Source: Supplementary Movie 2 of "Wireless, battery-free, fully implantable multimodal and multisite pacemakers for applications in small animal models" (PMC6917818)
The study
The authors build small wireless, battery-free devices for electrical and optical stimulation of the heart, and test them in isolated mouse hearts and in living rats.

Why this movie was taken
It is part of the ex vivo test of electrical pacing. An isolated, perfused mouse heart (described in the results as ChR2-expressing) is stopped from contracting with blebbistatin and loaded with the voltage dye di-4-ANEPPS. The device's electrode rests on the surface of the right ventricle; the stated pacing setting is 10 Hz, 5 ms pulses. Top: grey camera image of the heart with a colour overlay from the membrane potential signal; no colour scale is printed. Bottom: a trace against time, apparently the optical voltage signal, its recording site and units not given; a red dashed line marks the current time. The axis runs from about 0.35 to 1.25 s, so playback is greatly slowed. Recorded at 2 kHz. No scale bar.

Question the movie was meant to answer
Where and how does electrical activity appear and travel over the heart surface in this recording, and does this change over time?

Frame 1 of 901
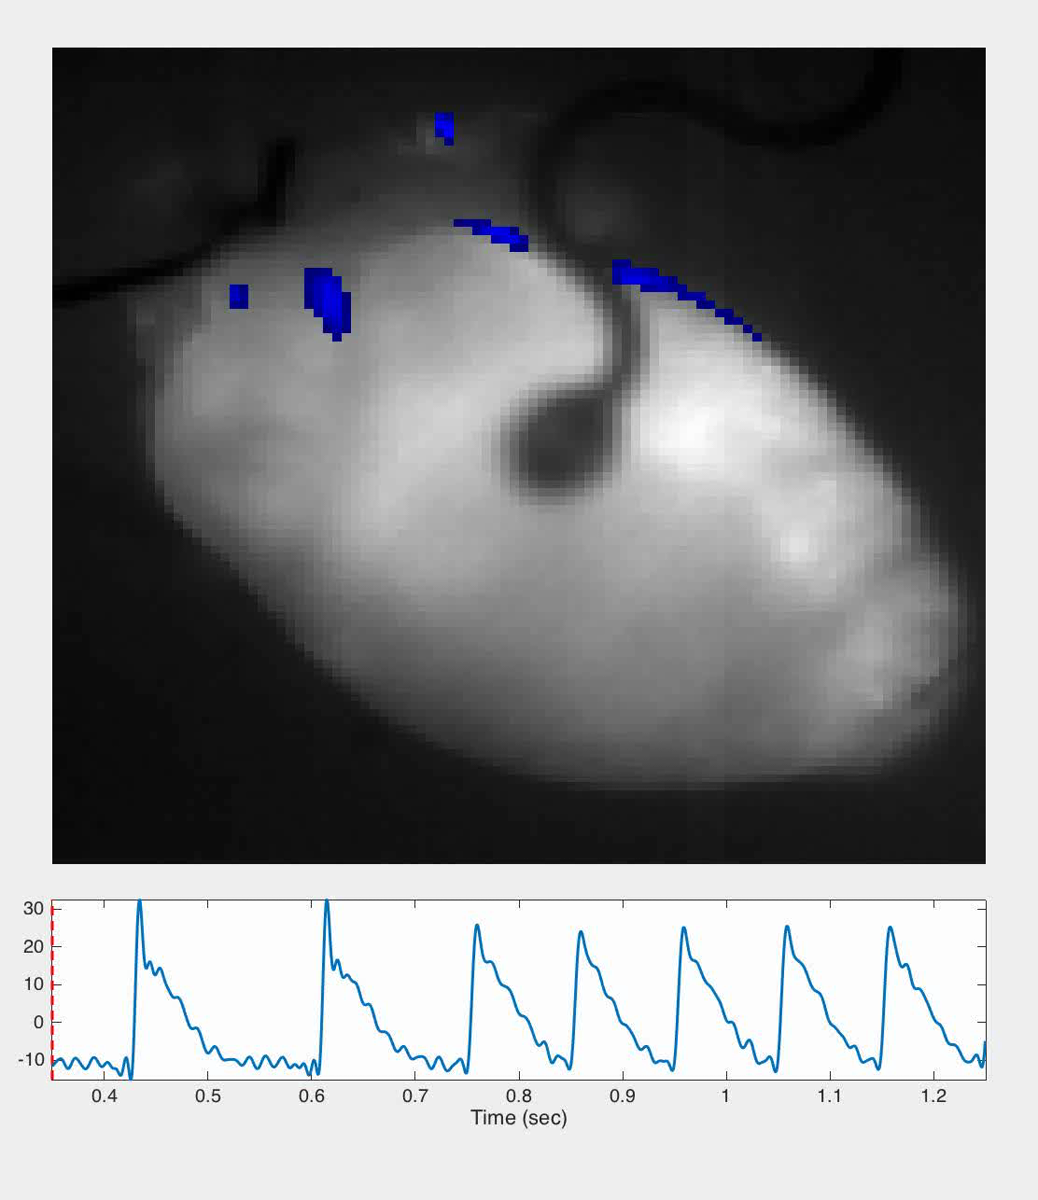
This is a perfused mouse heart in which myocytes coupled through gap junctions pass depolarisation from cell to cell. Normally the sinus node starts each beat, and after the AV node the His-Purkinje network excites both ventricles almost together through fast sodium current. Blebbistatin blocks myosin, so the cells still fire but barely move, and di-4-ANEPPS in their membranes reports voltage. The dark pad on its curved lead is probably the device electrode on the right ventricle. A captured pulse should excite the muscle beneath it first, then spread through slower working myocardium.

The ventricles are now at rest between beats. The time cursor sits at 0.35 s, where the trace is flat near its baseline, and almost the whole surface carries no voltage overlay. The few marked patches near the base and along the heart's edge form no front; they are probably noise where signal is weak, although atrial activity cannot be excluded from one frame.

The trace ahead shows two beats about 180 ms apart, then, after a shorter gap, beats every 100 ms, matching 10 Hz. The first two are therefore probably intrinsic and the later ones paced. The maps must show whether activation starts at the electrode once the rhythm changes.

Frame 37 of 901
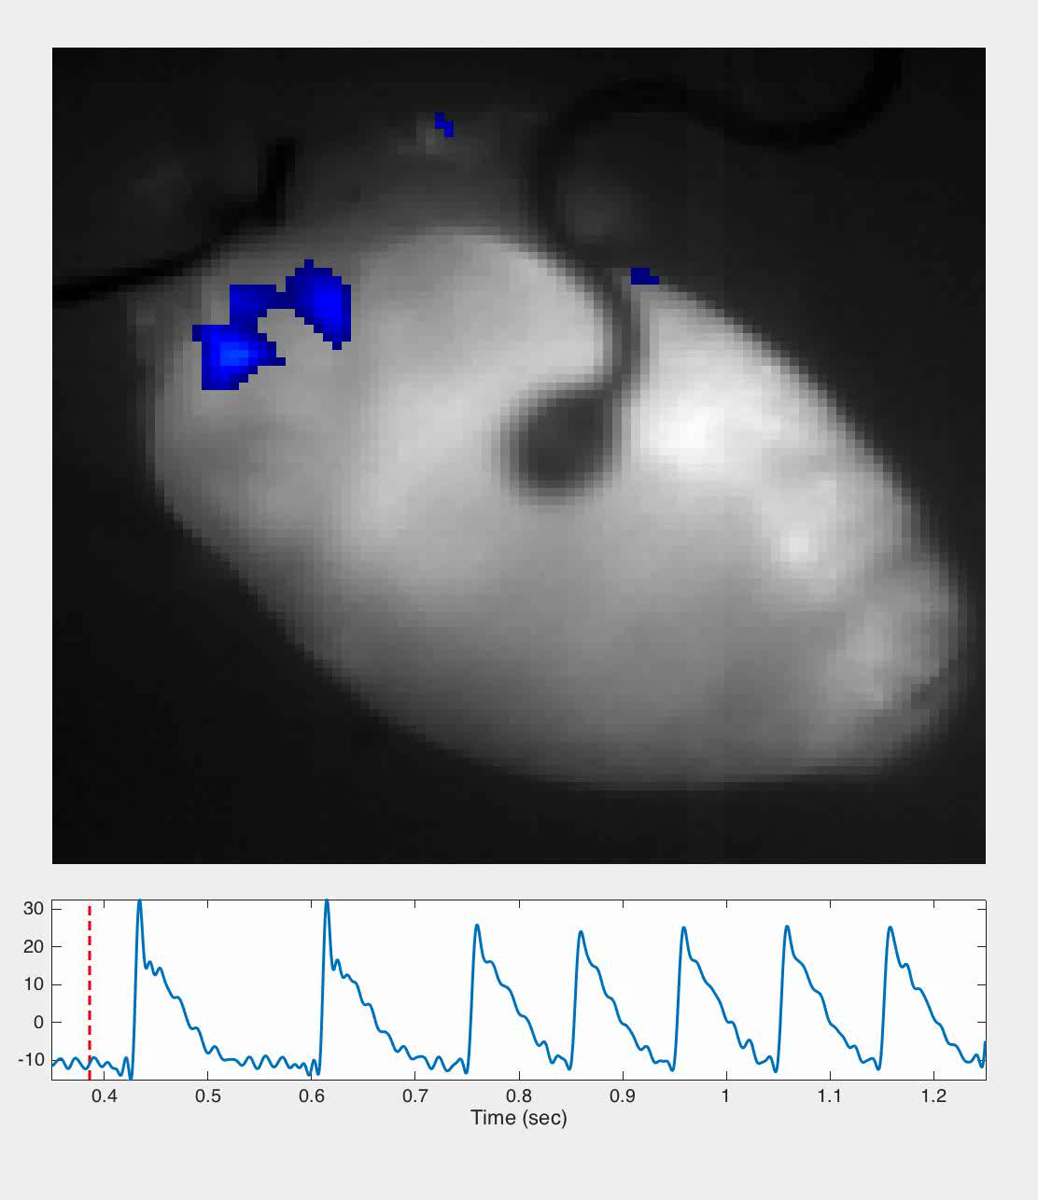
The atrium is probably starting the next beat while the ventricles are still at rest. For about 30 ms the heart shows only small flickering patches. Then, between about 0.380 and 0.386 s, tissue at the base, well away from the electrode, gains a new depolarised area with a stronger centre, which joins the patch already beside it. This exceeds the earlier flicker, and the flecks along the heart's edge shrink meanwhile, so a shared rise in noise is unlikely.

The trace stays flat and its upstroke comes only about 40 ms later, close to the atrioventricular delay known in mice. A sinus impulse could be crossing the atrial muscle now, to be held up in the AV node, where conduction depends on slow calcium current. This supports reading the first beat as intrinsic and makes the atrial activity left open earlier more likely. The older patch still looks like noise. The atrial reading needs spread across this tissue, and a repeat before the second beat.

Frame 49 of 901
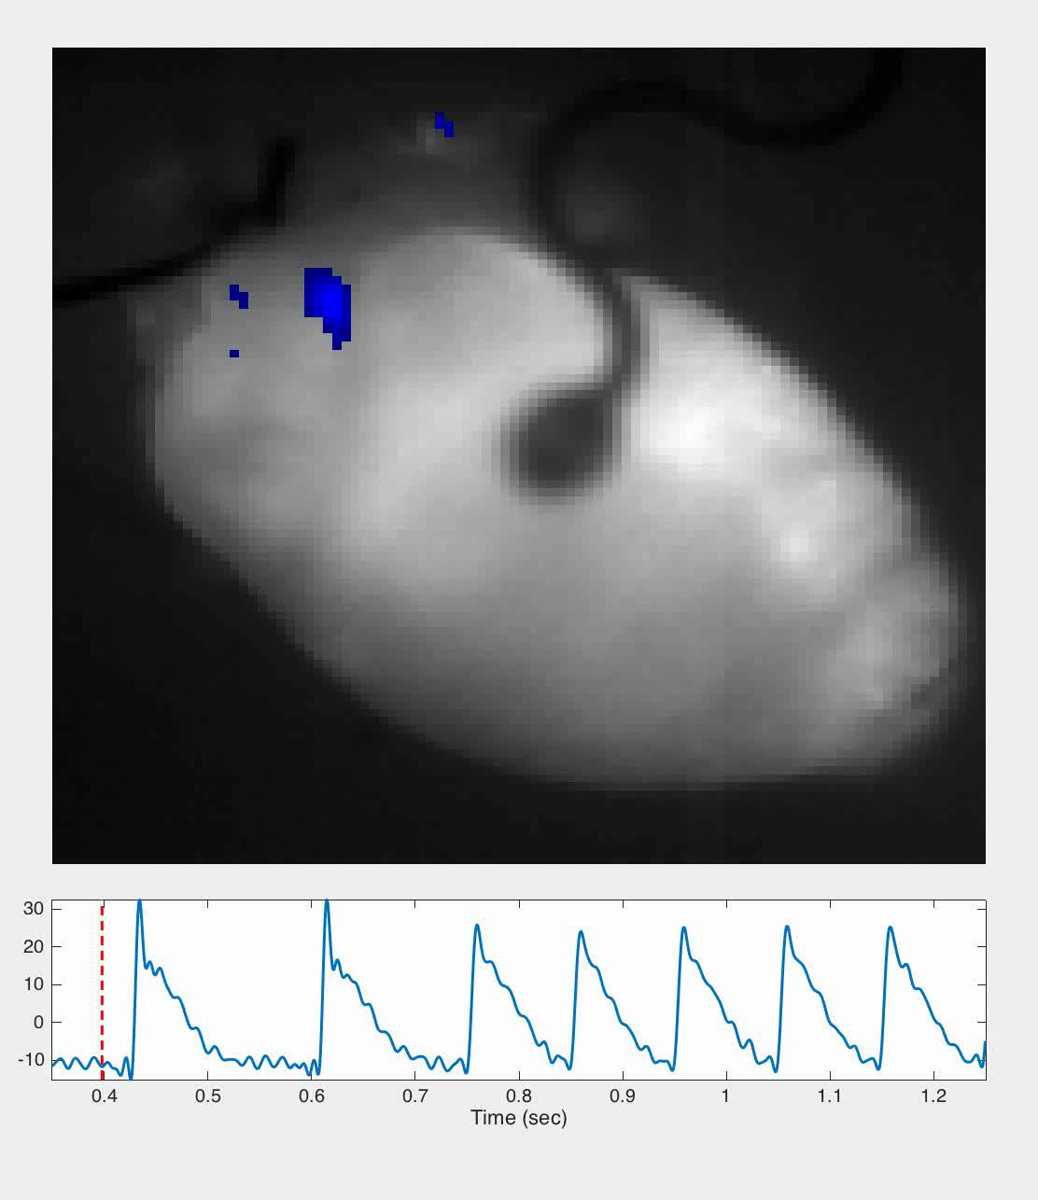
The atrium has now fired and largely recovered, while the ventricles have stayed at rest. Depolarisation fills the upper atrial tissue by about 0.388 s and reaches its lower part by 0.390 s. The part excited first starts to weaken by 0.392 s while the lower part stays strong, and most of the area is below display threshold by 0.396 s. This ordered spread supports the atrial reading over noise. Mouse atrial action potentials are known to be brief, because strong potassium currents repolarise the cells quickly, though the threshold also hides their tail.

The wave stops at a sharp edge facing the ventricle, probably the atrioventricular groove, where fibrous tissue insulates the two chambers. The impulse is probably now crossing the AV node, out of view, with the ventricular upstroke still about 30 ms away. The older patch brightened and dimmed with the wave, so calling it just noise was too simple: it probably overlies active atrium, with an offset that keeps it visible between beats.

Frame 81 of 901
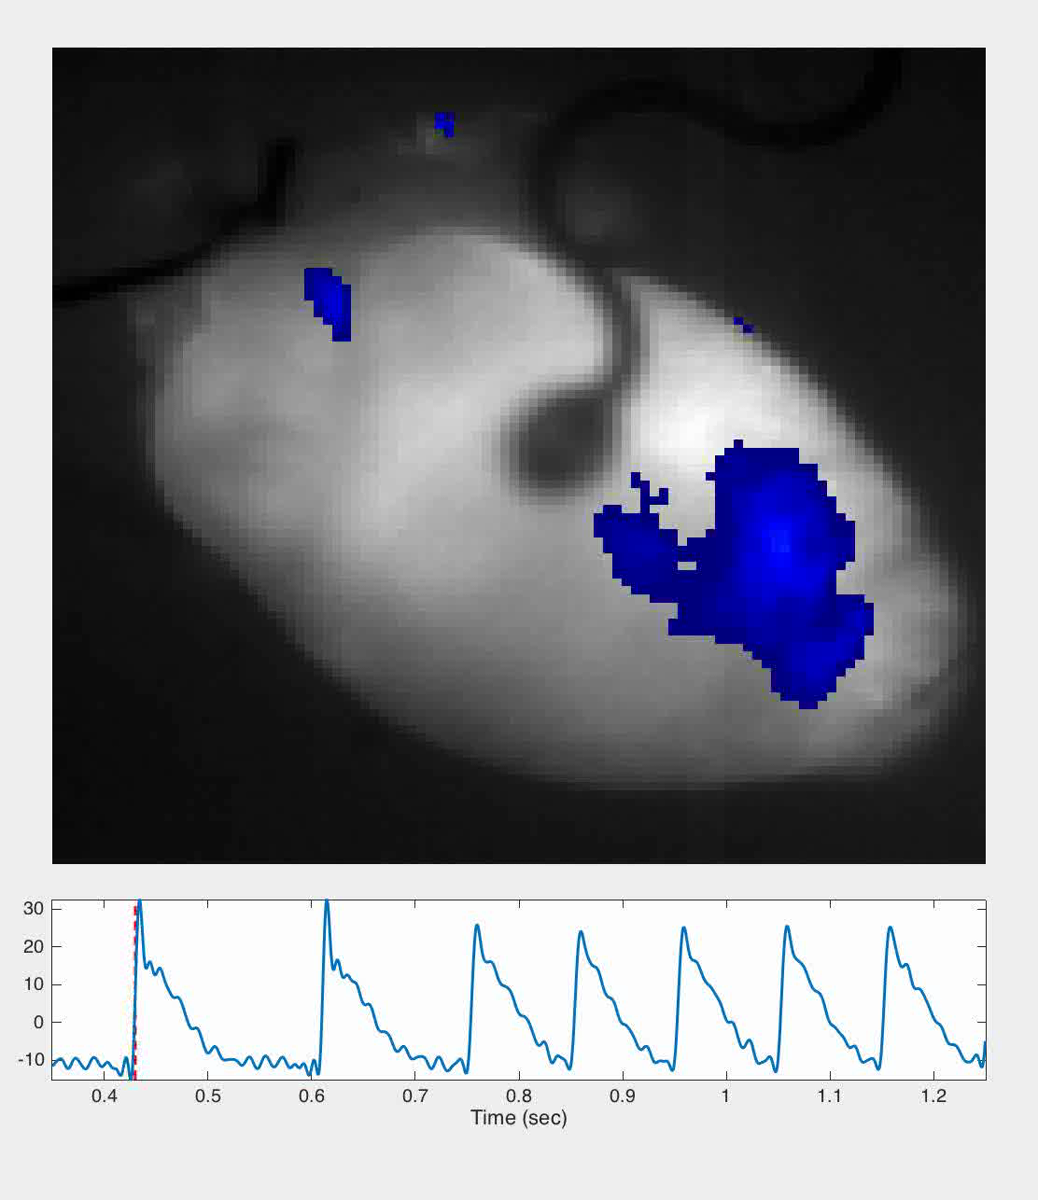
The first ventricular beat has begun, and it starts toward the apex, not at the electrode. The ventricles stay silent from 0.398 to 0.425 s, while the impulse is probably held in the AV node. By 0.430 s, as the trace climbs its upstroke, a broad area of ventricular muscle has depolarised. It is strongest well apical of the pad, with a weaker lobe reaching back toward the pad; the muscle around the pad and the whole base are still below threshold.

So much surface firing within 5 ms suggests several near-simultaneous arrivals from beneath. Purkinje fibres are known to excite the inner wall first, and the wave then crosses to the epicardium as breakthrough, often near the apex in mice. The roughly 45 ms lag after atrial onset fits AV conduction, so this beat looks intrinsic. An apical ectopic focus is less likely, but one beat cannot exclude it; the second should repeat both the atrial wave and the lag.

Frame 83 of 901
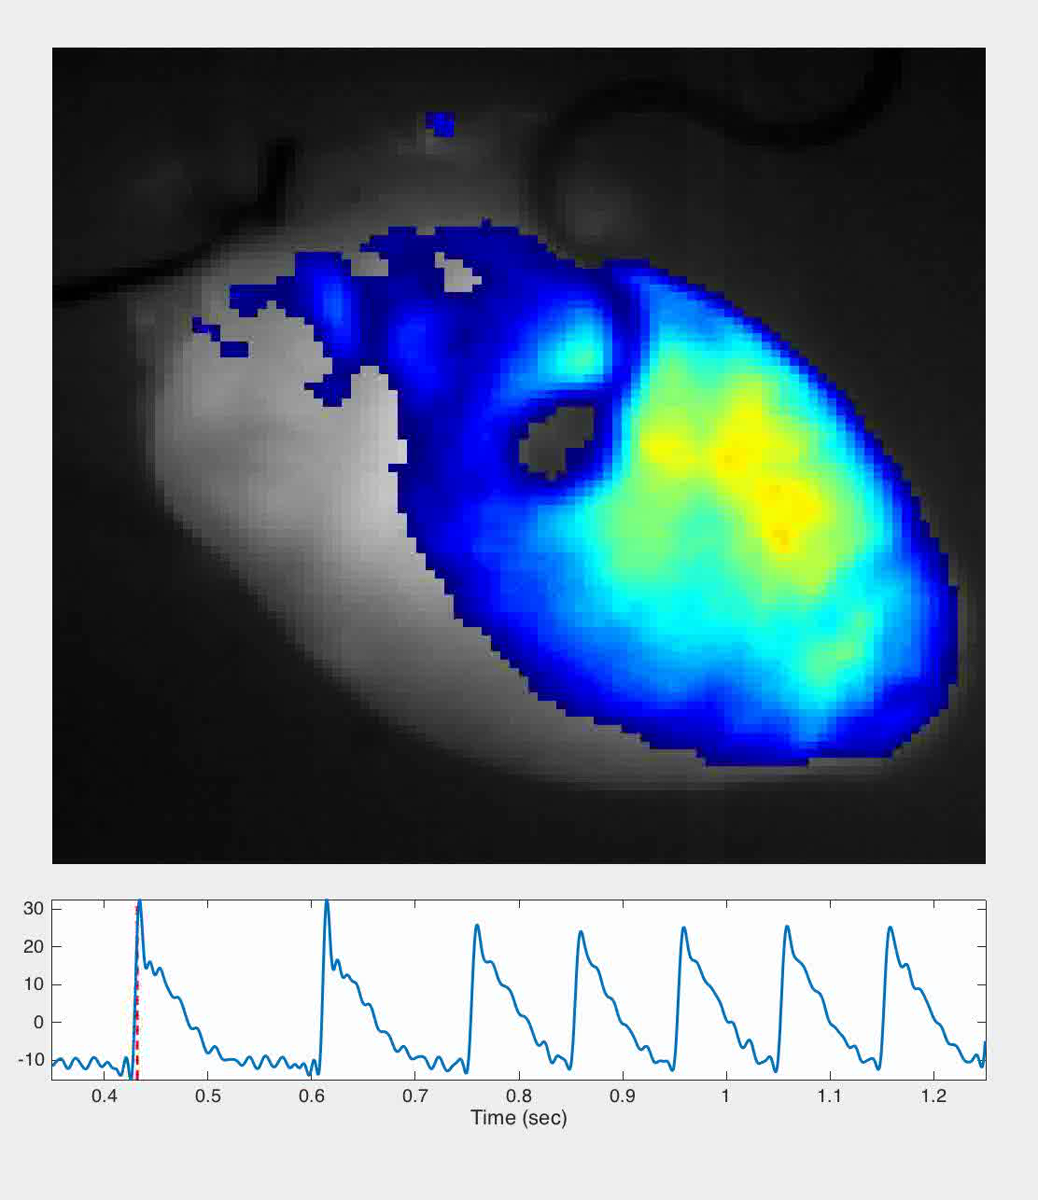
The first beat is now sweeping the ventricles at the speed expected when Purkinje fibres deliver it to many sites. In about 2 ms, to 0.432 s, depolarisation grows from the apical patch to the apex, around the pad and up to the base, while the trace nears its peak. Only the basal part of the ventricles on the far side of the pad, and the flank running from it toward the apex, remain below threshold.

Working mouse myocardium conducts at roughly 0.5 mm per ms, so a single point source would probably have covered less. Fresh breakthroughs arriving from the inner wall, joined by gap-junction spread, fit better and make an apical ectopic focus less likely. Without a scale bar this is only an estimate, and display threshold and smoothing exaggerate the advance.

The strongest signal stays apical of the pad, close to the first patch, though brighter dye fluorescence there may add to it. The pad shades its own muscle, but activation reached its surroundings from outside, so the electrode did not start this beat.

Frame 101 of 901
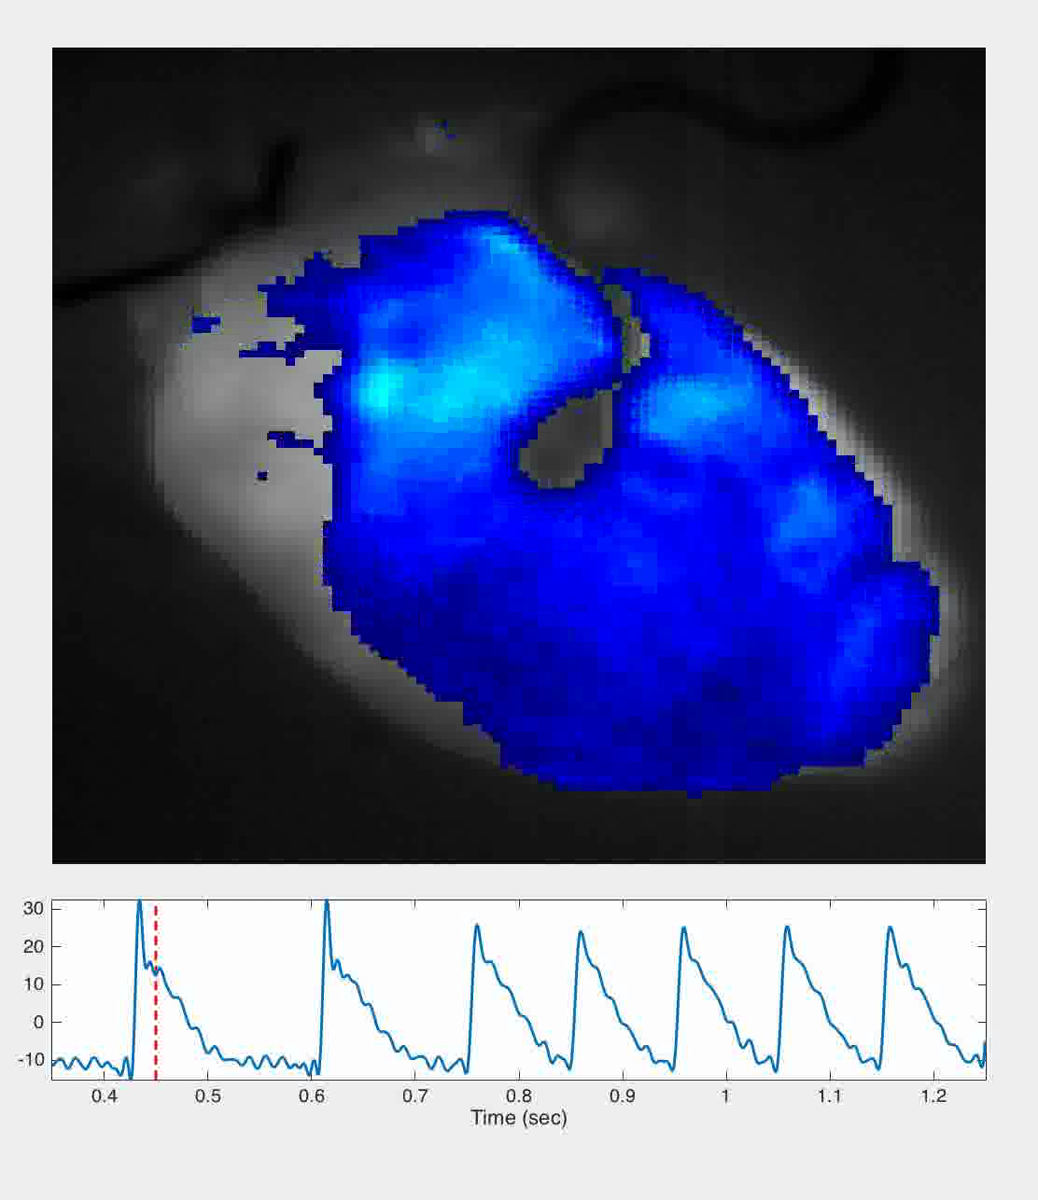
The first beat has completed its sweep and the ventricles are now repolarising in the two-step way known for mouse muscle. Depolarisation peaks apical of the pad at about 0.435 s, then on the basal side at about 0.438 s, confirming apex-to-base order across the pad. Apical muscle is by then already weakening, so the first recovery is very fast. In mouse myocytes, transient outward potassium current through Kv4 channels drives this early drop. Signal then changes little from about 0.441 to 0.447 s, matching the shoulder on the trace, probably where calcium current briefly balances potassium efflux, although filtering may shape it. By 0.450 s most muscle has weakened further, with the base still strongest, as expected if it fired later.

The ventricular muscle bordering the atrium, silent at 0.432 s, has joined by 0.438 s. The tissue still unmarked beyond it is mostly the atrium itself, which fired about 45 ms earlier and has recovered; the sharp limit of the ventricular signal fits the insulating atrioventricular groove. The far flank gains overlay as the opposite edge loses it, more likely residual motion than late activation.

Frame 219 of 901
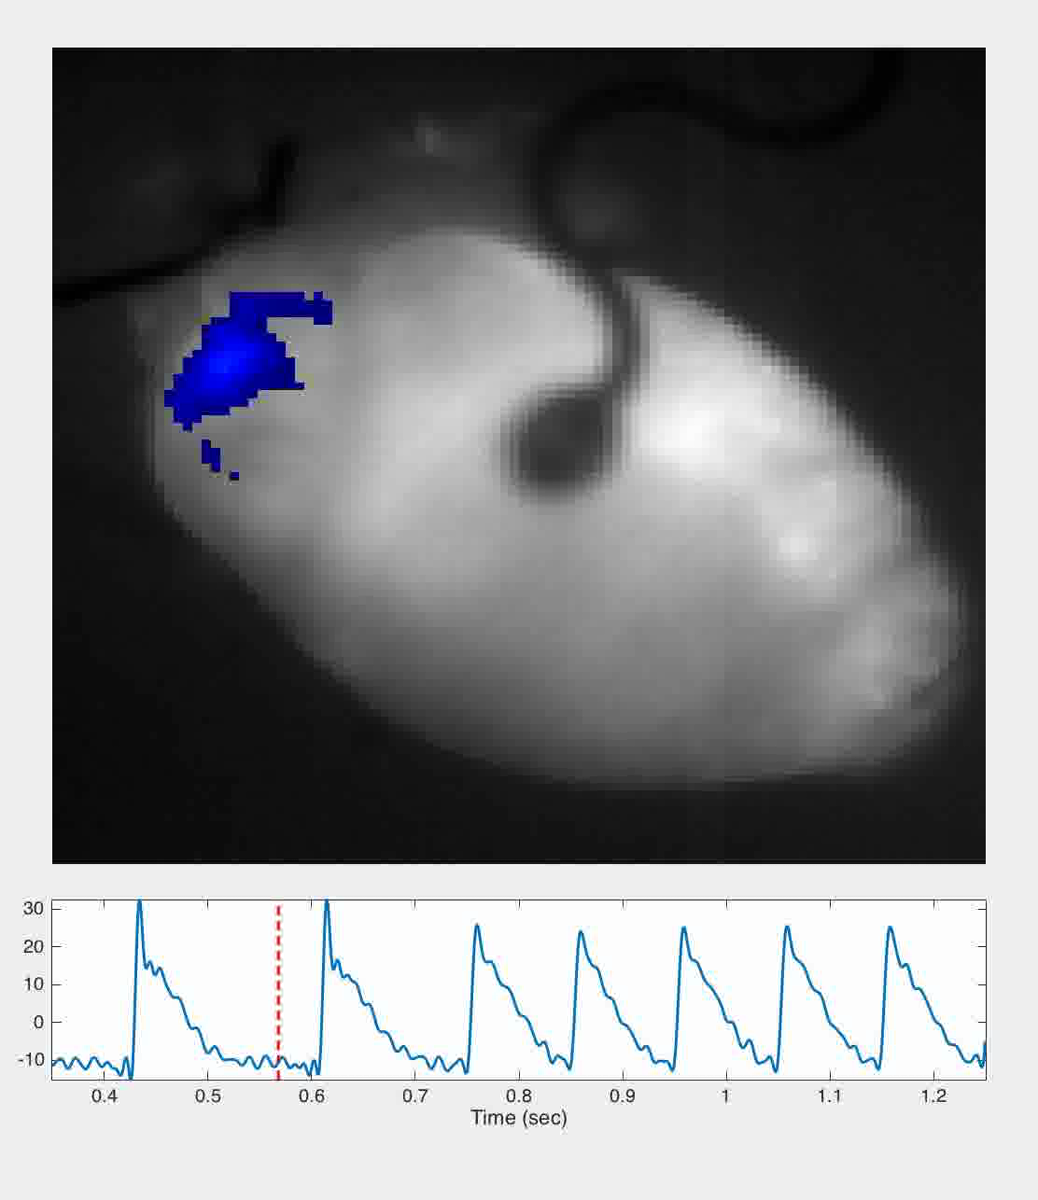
The ventricles have finished repolarising and rested, and the atrium is now starting a second beat. Voltage signal has left most muscle around the pad by about 0.47 s, and the whole surface is below threshold by about 0.51 s, when the trace is back near baseline. This slow final recovery, carried in mice mainly by delayed potassium currents, makes the beat last about 80 ms. The last signals follow the heart's rim and the atrioventricular border, where slight residual contraction would create false signal, so recovery order cannot be read from them.

At 0.568 s, atrial tissue at the base depolarises again while the ventricles stay silent. It comes about 180 ms after the first atrial onset, matching the spacing of the two ventricular beats, and about 40 ms before the next upstroke. This repeat strongly favours sinus rhythm conducted through the AV node over an apical ectopic focus. The older basal patch vanished during this rest, so it was not a fixed offset as I suggested, but probably drift or filtering early in the record.

